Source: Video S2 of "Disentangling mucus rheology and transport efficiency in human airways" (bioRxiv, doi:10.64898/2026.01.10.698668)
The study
The authors grow human bronchial epithelium from primary cells of healthy donors at an air-liquid interface, with medium below and air above. The cultures contain mucus-producing goblet cells and ciliated cells, and can form mucus vortices. The authors measure mucus transport, mucus mechanics and ciliary beating, and ask how they relate.

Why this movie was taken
It is part of setting up a standard measure of mucus transport, using a mucus vortex as the test area. It is a single bright-field view with no fluorescent marker. Cellular debris naturally trapped in the mucus serves as a visible tracer of its motion; the methods describe a 20x objective, 37°C and humidified air with 5% CO2 for such recordings. No drug treatment is stated, and the text does not say whether this mucus is native or over-hydrated. The printed clock runs from 0 to 30 s over 151 frames, about 0.2 s apart if evenly spaced. Scale bar 100 µm.

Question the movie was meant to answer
How does the debris in the mucus move over time, and how do the pieces move relative to one another across the vortex?

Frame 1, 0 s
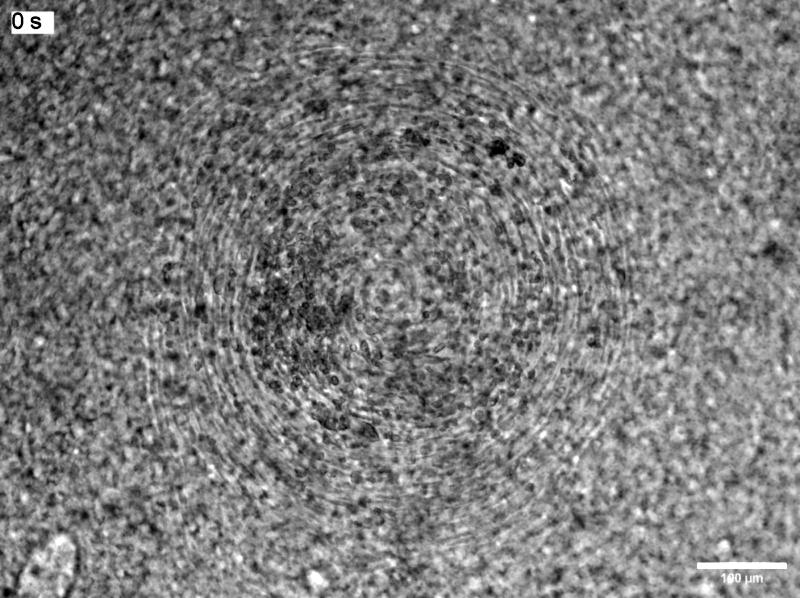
A cultured human bronchial epithelium lies beneath a layer of mucus that its cilia have probably organised into a swirl. Goblet cells secrete gel-forming mucins, which hydrate into a viscoelastic network. Ciliated cells beat in the thin periciliary liquid below, and their tips push the gel along. In the airway, aligned beating carries mucus and trapped particles toward the throat. In other cultures, mucus swirls sit over cilia whose beat directions are themselves arranged in a circle, with a size that follows ciliary density rather than the shape of the dish (PMC5799192), and the beats slowly turn to align with the flow (PMC7242329).

Here the view has a circular organisation about 500-550 µm across, far wider than one cell, with fine concentric striations around a common centre. These could be gel strands drawn out along the flow, or circular order in the surface underneath; one frame cannot separate the two. Rounded bodies, many around 10 µm and probably shed or dead cells, crowd the inner region, most densely to one side of the centre, with a few compact clumps farther out. Outside the swirl the grainy epithelial surface shows no such order.

One frame cannot give direction or speed. The test is whether the debris keeps its spacing while turning, as in a cohesive gel rotating as one piece, or whether inner and outer pieces slide past each other, as in a sheared fluid.

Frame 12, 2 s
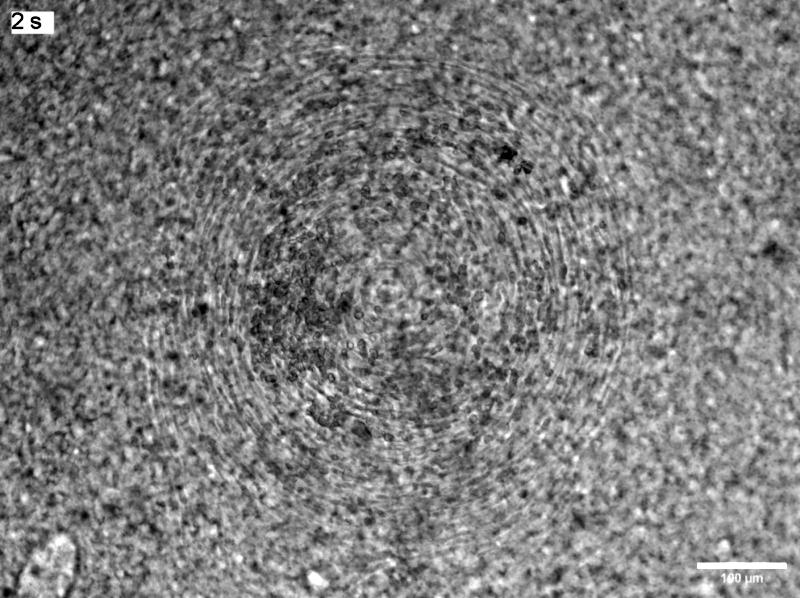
The cilia are turning this mucus clockwise, slowly and steadily, as seen in this view. The paired dark clumps in the outer swirl advance together by about 10 µm in just over 2 s, roughly 4.5 µm/s, and keep their spacing. On the opposite side, debris clumps somewhat nearer the centre move about 8 µm the other way, as rotation requires, while bodies near the centre shift only a few micrometres. Allowing for their different radii, these pieces all turn through almost the same angle, about 3°, which favours a cohesive gel over strongly sheared fluid, although 2 s is too short to exclude modest slip.

Solid-like turning is probably possible because the mucin network averages the push of many beating cilia. The epithelium around the swirl stays put, so the motion belongs to the mucus. One dark spot at the swirl's edge, beside the densest debris, does not move; it may belong to the cells beneath or be stuck to them rather than carried in the gel.

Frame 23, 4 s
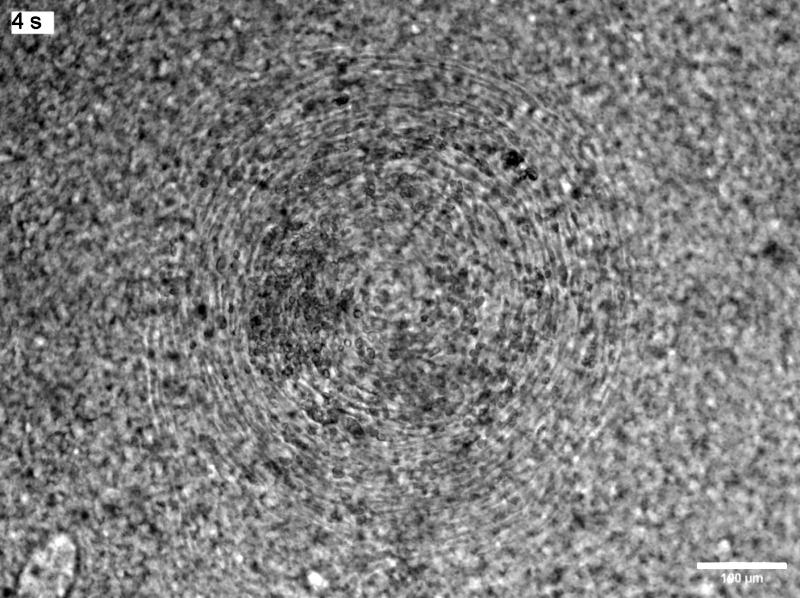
The mucus keeps turning clockwise as a coherent sheet, which strengthens the case for a cohesive gel. The paired dark clumps travel about 10 µm, the same as in the previous interval, still side by side at constant spacing, and the debris clump on the opposite side moves roughly 8 µm. A row of small rounded bodies closer to the centre shifts only about 3 µm yet stays in line. Scaled by radius, these pieces all turn about 3°. Speed therefore rises with distance from the centre, as when an entangled mucin network spreads local ciliary pushes across the whole patch.

The dark spot beside the dense debris again stays put while the gel passes, supporting attachment to the epithelium or to a static layer. Several bodies near the rim become distinct. The grain around the swirl is no sharper than before, so a change of focus is unlikely; mobile bodies sliding over a fixed dark-and-bright pattern could change their outlines in this way.

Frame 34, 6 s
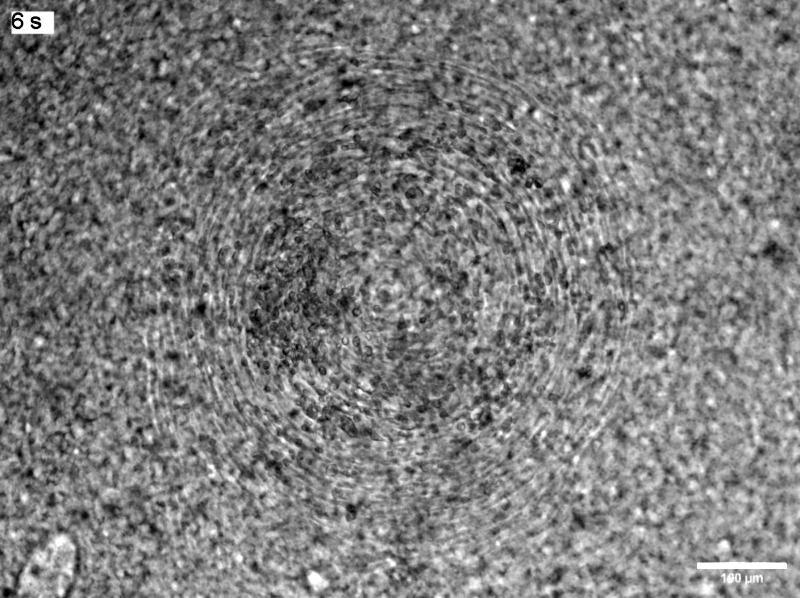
The cilia keep the mucus turning clockwise at a nearly constant rate, with no stop or burst over these 2 s. The paired dark clumps advance about 10 µm, near 4.5 µm/s, at the same spacing, so there is no sign of progressive slowing. Bodies near the centre creep only 1-3 µm, again about the same 3° of turn as the clumps. Such smooth motion probably reflects many cilia beating out of step, their strokes averaged by the elastic mucin network.

The outer mucus shares this rotation: mobile debris about 215-230 µm from the centre, toward the upper rim, moves 11-13 µm, its full share for that radius. A dark spot among it near the upper rim does not move at all, like the spot beside the dense debris. The swirl therefore shows two overlapping populations, debris carried by the gel and a fixed pattern seen with it. Their overlap can make rim bodies look abruptly sharper or fainter without any change in focus or any new debris.

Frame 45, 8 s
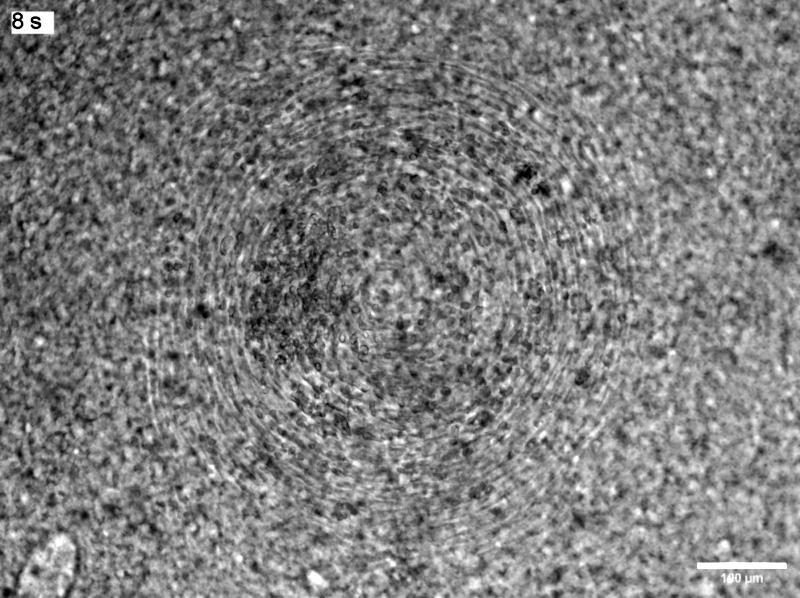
The cilia keep the mucus turning clockwise at the same rate: the paired dark clumps advance about 10 µm, between 4.5 and 5 µm/s, still about 24-25 µm apart. The turn is gradual, with no visible pause or jump. Since the start the pair has turned about 11-12°, so a full circuit would take around 4.6 min if this pace held, slow enough for the mucin network to average a great many ciliary strokes.

The farther debris keeps up. Mobile clumps toward the upper rim and downstream of the pair, about 215-225 µm from the centre, move roughly 10.5-12 µm, and one low in the swirl at about 150 µm moves close to 8 µm, all near 3°. Small bodies nearer the centre creep a few micrometres, close to the same angle. This favours a gel that holds its shape from the inner swirl well into the outer part, with no measurable slip between them. The fixed spot beside the dense debris does not move.

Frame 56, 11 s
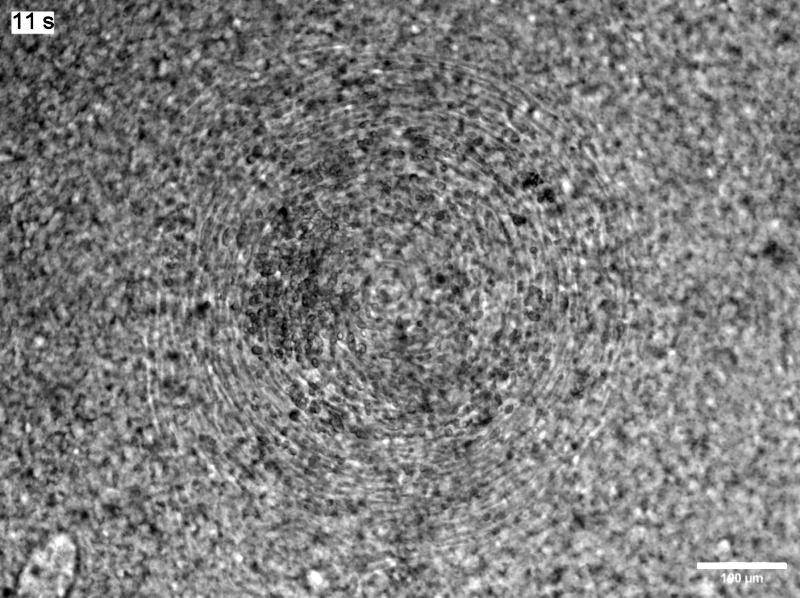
The cilia keep driving the mucus clockwise at an unchanged pace, so the rotation behaves like a sustained steady state rather than the after-effect of one push. The paired dark clumps advance about 10-11 µm, near 5 µm/s, and stay about 24-25 µm apart. A dark body inward of them and bodies nearer the centre move in proportion to their smaller radii, turning about 2.5-3°, and the clump downstream of the pair moves about 12 µm, its full share. This fits a mucin network that holds its shape across the inner, middle and outer swirl.

Bodies among the dense debris look sharper at this moment, but the surrounding grain does not change with them, so a shift of focus is not indicated. Neither is new shedding; crowded mobile bodies passing over the fixed pattern are a simpler explanation.

The spot beside that debris does not creep with the flow, as expected of something belonging to, or held on, the surface beneath.

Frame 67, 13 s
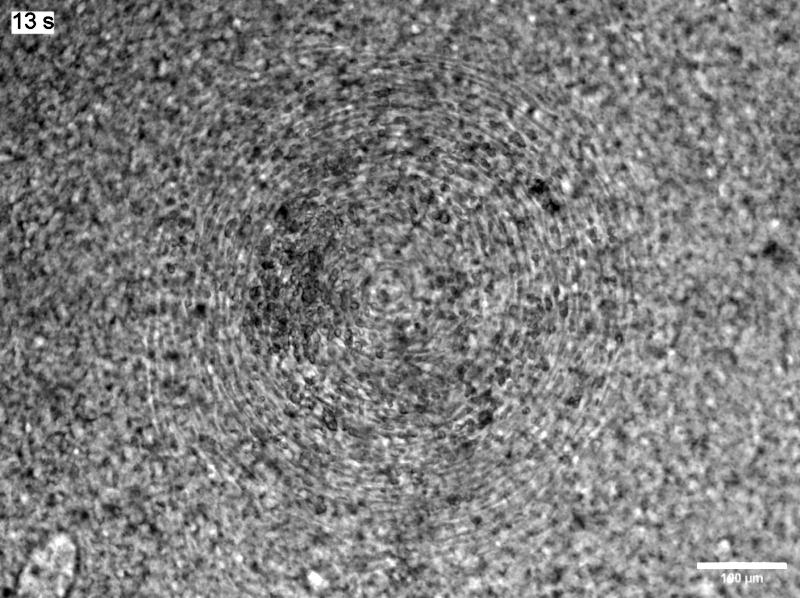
The cilia keep turning the mucus clockwise at much the same pace: the paired dark clumps advance about 9-10 µm, roughly 4.3 µm/s and a little under 3° of turn, and remain about 24-25 µm apart. Their spacing has held for 13 s, so this part of the mucin network is being carried rather than visibly stretched. The clump downstream of them moves about 11 µm, so the outer swirl keeps pace.

Not everything in the swirl shares the motion. A dark spot at the upper edge of the dense debris stays within about 1-2 µm of its position, although rotation with the pair should carry it about 8 µm. It probably belongs to the epithelium or is attached to it, seen through the moving mucus. The outlying spot beside the debris also stays put.

Many rounded bodies look fainter, while the surrounding grain stays as sharp as before. Changing overlap between the carried bodies and the fixed pattern can account for this, without the gel rising or sinking.

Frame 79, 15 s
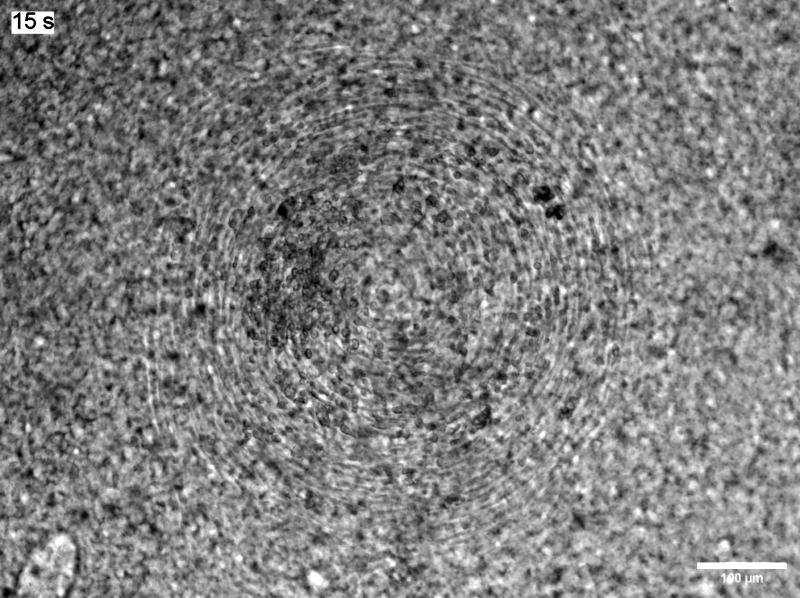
The cilia keep turning the mucus clockwise without a visible pause or surge. The paired dark clumps advance about 10.5-11 µm, near 4.5 µm/s and 3° of turn, and keep their spacing, so ciliary drive shows no sign of weakening.

Debris at other radii turns by the same angle, but fixed features lie among it. A compact dark clump low in the swirl does not shift, where rigid turning with the pair would carry it about 9 µm. It is therefore not gel dragging behind its neighbours by a small amount; it behaves like the spots beside and atop the dense debris, as part of the surface beneath or something held on it. It darkens as mobile bodies pass across it, which can mimic a change of shape or a small step.

Many rounded bodies look sharper partway through the interval, with outlines that suit shed cells. The spot at the upper edge of the dense debris also looks more distinct yet stays put; mobile bodies passing over or beside it could produce that.

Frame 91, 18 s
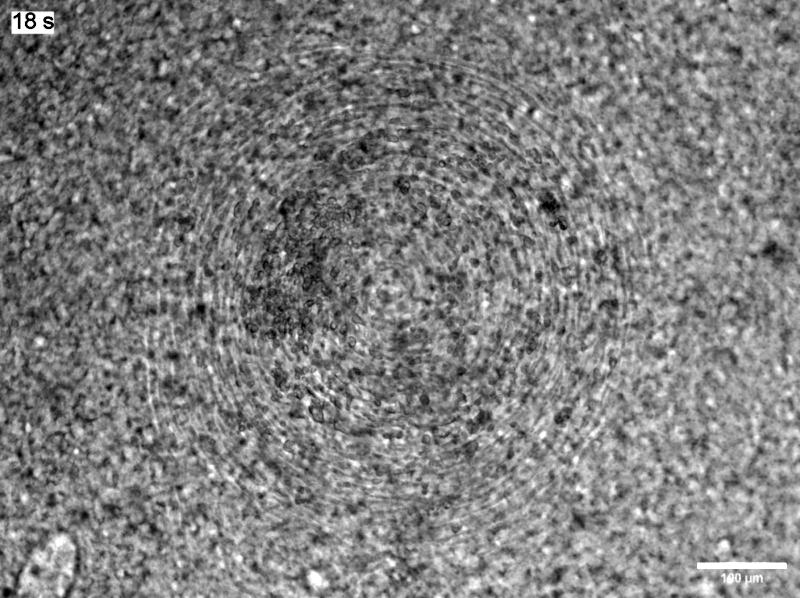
The cilia carry the mucus clockwise at an essentially steady pace. The paired dark clumps move about 11 µm over the interval, near 4.5-5 µm/s, and stay roughly 24-25 µm apart. A dark body above the centre, at just over half their radius, moves about 5-6 µm. Both turn by about 3°, as expected if the mucin network holds its shape between them.

The compact clump low in the swirl again does not move, although turning with the pair should carry it about 9 µm, so attachment to the cells or to a still layer, or identity with them, is likely. The clump farther out beside it tells the opposite story: it travels about 13 µm, its full share for a radius of about 230 µm. There is thus no sign of drag on this side; a carried clump passes close to a fixed one. The spots beside and atop the dense debris remain fixed, so mobile gel and stationary material overlap here too.

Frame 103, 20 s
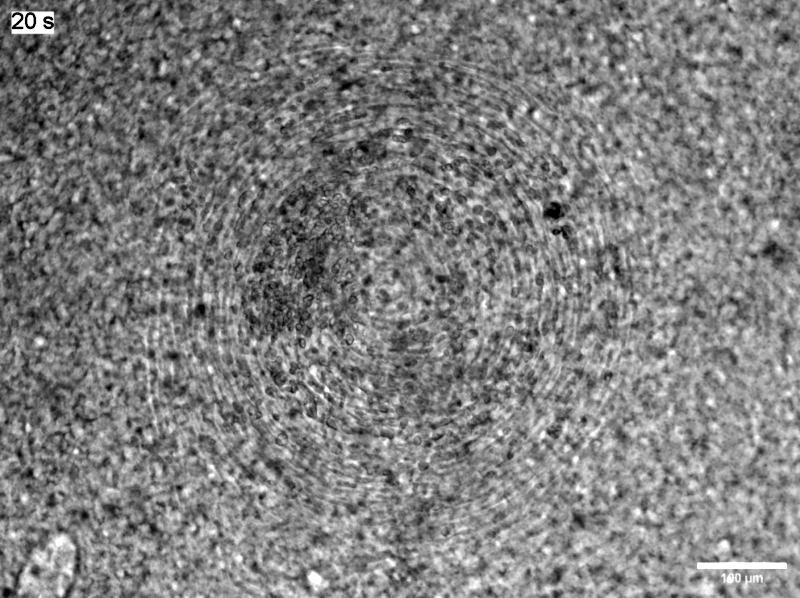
The cilia keep the mucus turning clockwise at a steady pace. The paired dark clumps advance about 10 µm, near 4-4.5 µm/s and 3° of turn, and stay roughly 25 µm apart. The dark body above the centre moves about 6-7 µm, close to its share. Summing the intervals, the pair has turned about 26° in 20 s, a circuit of roughly 4.6 min.

The compact clump low in the swirl grows paler without moving, as mobile debris that had lain over it moves on. The carried clump outside it loses contrast as it crosses brighter fixed grain, yet it can still be followed and advances about 14 µm, slightly more than its share and within error. The pair looks sharper at the same time, but its own contrast against the fixed pattern does not change consistently, so no difference in height or layer is needed to explain these appearances. The spot beside the dense debris stays put.

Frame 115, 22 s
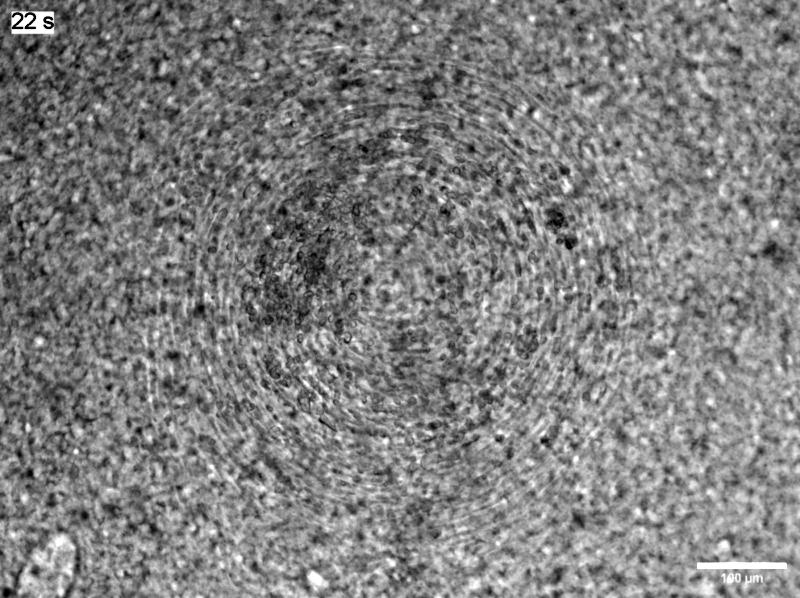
The cilia keep the mucus turning clockwise without a visible pause. The paired clumps advance about 10-11 µm, near 3° of turn. The dark body above the centre moves about 5-6 µm, and small rounded bodies below the dense debris creep about 2-5 µm. These distances scale with radius, as expected if the mucin network still carries the inner and middle swirl together.

The pair may look slightly farther apart, but its larger clump now overlaps fixed dark grain; judged from the moving material alone, the spacing is still about 24-25 µm. There is no good evidence that the gel stretches here.

Farther out, the clump on the lower side downstream of the pair moves about 12 µm along the flow, close to rigid turning, so the outer mucus keeps up with the middle. By contrast, a dark spot near the upper rim and the spot beside the dense debris stay put, and probably belong to, or are held on, the surface under the moving mucus.

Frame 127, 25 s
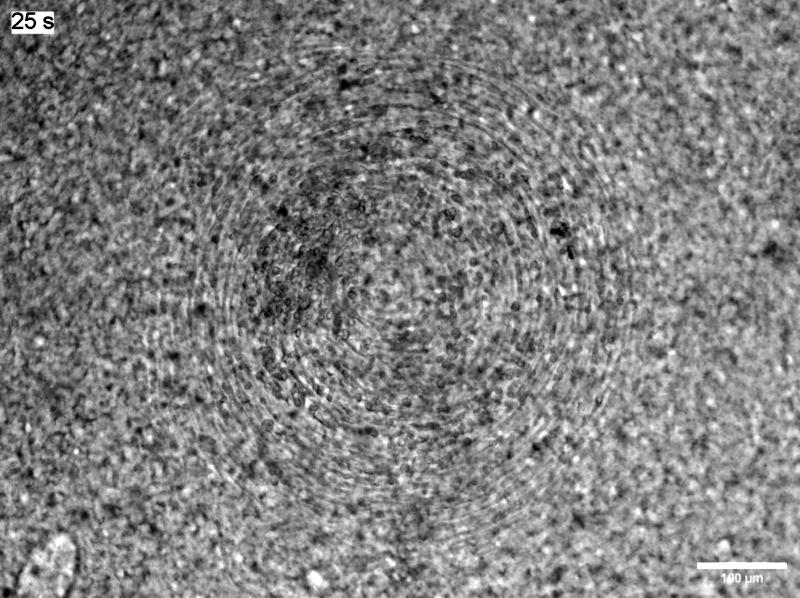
The cilia keep the mucus turning clockwise at an essentially steady pace. The paired dark clumps advance about 12 µm, near 5 µm/s and 3.4° of turn. That is slightly above earlier intervals, but the swirl as a whole turns 3.1-3.4°, so there is no real surge. The dark body above the centre moves about 6-7 µm and a rounded body below the dense debris about 5-6 µm, both again near 3-3.5°, so the mucin network still carries the inner and middle swirl together.

The pair's spacing is about 25 µm, its usual value, so the gel between the two clumps shows neither lasting stretch nor recoil.

The outer clump downstream of the pair follows the flow by about 11 µm where rigid turning predicts roughly 13 µm; the difference is within tracking error, and the outer swirl taken together turns at almost the same rate. The spots beside the dense debris and near the upper rim stay put.

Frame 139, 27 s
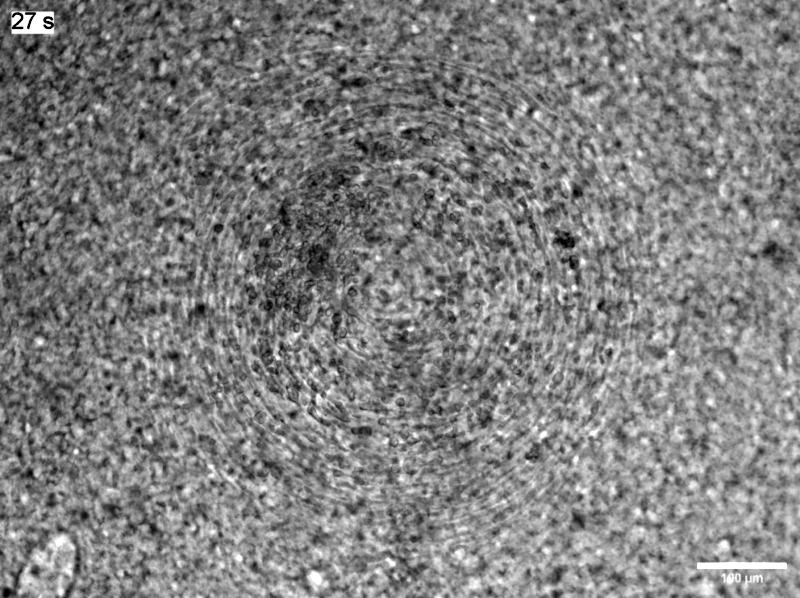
The cilia keep the mucus turning clockwise at an essentially steady pace. The paired dark clumps advance about 10-11 µm, near 3° of turn, and remain about 26 µm apart. The dark body above the centre moves about 6 µm, its share.

The outer clump downstream of the pair moves about 13-14 µm, what its radius of about 230 µm predicts for rigid turning. The coherent mucin network therefore reaches at least that far out on this side.

Material that does not travel is clearest around the dense debris and below it. The spots beside and atop the mass, an angular outline below it and the compact clump low in the swirl shift less than about 2 µm, where turning with the pair would carry the nearer pieces about 9 µm. They probably belong to the epithelium, or adhere to it or to a static layer, with mobile gel sliding past, although focal depth remains unknown.

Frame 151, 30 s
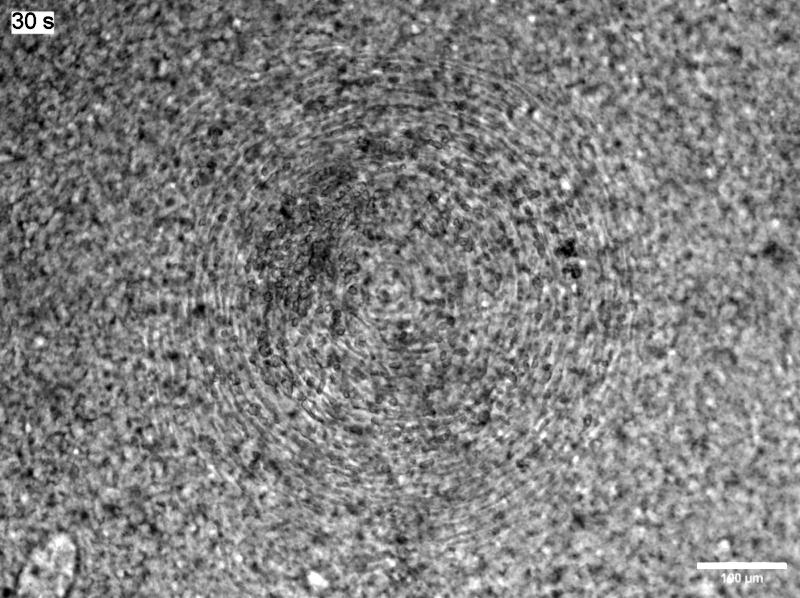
The cilia keep the mucus turning clockwise to the end of the recording at the same slow pace. The paired dark clumps advance about 11-12 µm, near 3° of turn, and the outer clump downstream of them about 12 µm, roughly what its larger radius predicts. The pair's spacing is about 24-25 µm, its starting value, so the mucin network shows no lasting stretch there. Summed over 30 s, the pair has turned about 39°, a circuit of roughly 4.6 min.

The dense debris travels too: bodies in its darkest part advance about 5 µm, their expected share. The mass can seem to stand still because it passes over a dark patch that stays in place. The spots beside and atop it, and the compact clump low in the swirl, do not move.

Overall, the tracked mucus turns much like one cohesive gel, sliding past fixed features that most simply belong to the surface below. Without visible cilia, the drive beneath remains inferred.

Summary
In this airway culture, goblet cells supply mucins that hydrate into a gel, and ciliated cells beating beneath it probably push the gel in a circle. In other cultures such swirls form over circularly arranged beats and do not depend on the dish's shape (PMC5799192). From 0 to 30 s the mucus turned clockwise without a stop or slowing: each interval gave about 1.3-1.4° per second, within about 3% of the mean. The paired dark clumps, about 200 µm from the centre, moved at 4.2-5.1 µm/s and turned about 39°, a circuit of about 4.6 min. The surrounding epithelium stayed put.

Two patterns overlap inside the swirl: debris carried by the gel, including the dense mass, and a fixed pattern that does not move in 30 s. The spots beside and atop the dense debris, the upper-rim spot and the compact low clump belong to the second. Debris passing over them changes their contrast; overall sharpness never jumps, so no general focus change is evident.

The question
The movie answers this well out to about 255 µm. Debris circles a common centre, moves faster farther out and keeps nearly the same angular speed: about 40-41° in 30 s at 35-200 µm, and 2-3% less at 235-255 µm. The pair's spacing stayed about 24-26 µm throughout. Neighbouring pieces therefore hardly move relative to one another, as in a cohesive gel rotating as one body. Beyond about 260 µm this breaks down: the few mobile bodies there turn at about 1.1° per second at 267 µm and near 1.0-1.1 at 280-290 µm. The outer edge thus lags by 15-20%, in a rim some 30 µm wide, and no turning can be followed past about 300 µm.

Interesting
The concentric striations belong largely to the fixed pattern, which is elongated around the swirl's centre within the swirl but not around other points outside it. My first reading, gel strands carried by the flow, is therefore doubtful. Circular order of the epithelium or its cilia, or a static mucus layer, could cause it; image processing is not excluded. Persistence is sure, cause uncertain. High-speed imaging before and after washing off mucus would test this.

Equal angular speed need not come from gel stiffness alone. In similar cultures, ciliated-cell density and beat alignment rise with radius, so the driving force itself grows in step with the speed (PMC5799192). This movie cannot separate the two. Diluting the mucus, or mapping beats under the same swirl, would.

The lagging rim may be where the gel thins, drags on still surroundings or loses aligned beating. The lag is fairly sure, but rests on few bodies, and its cause is a guess. Fluorescent beads tracked across the edge, with ciliary beat maps, would test it.

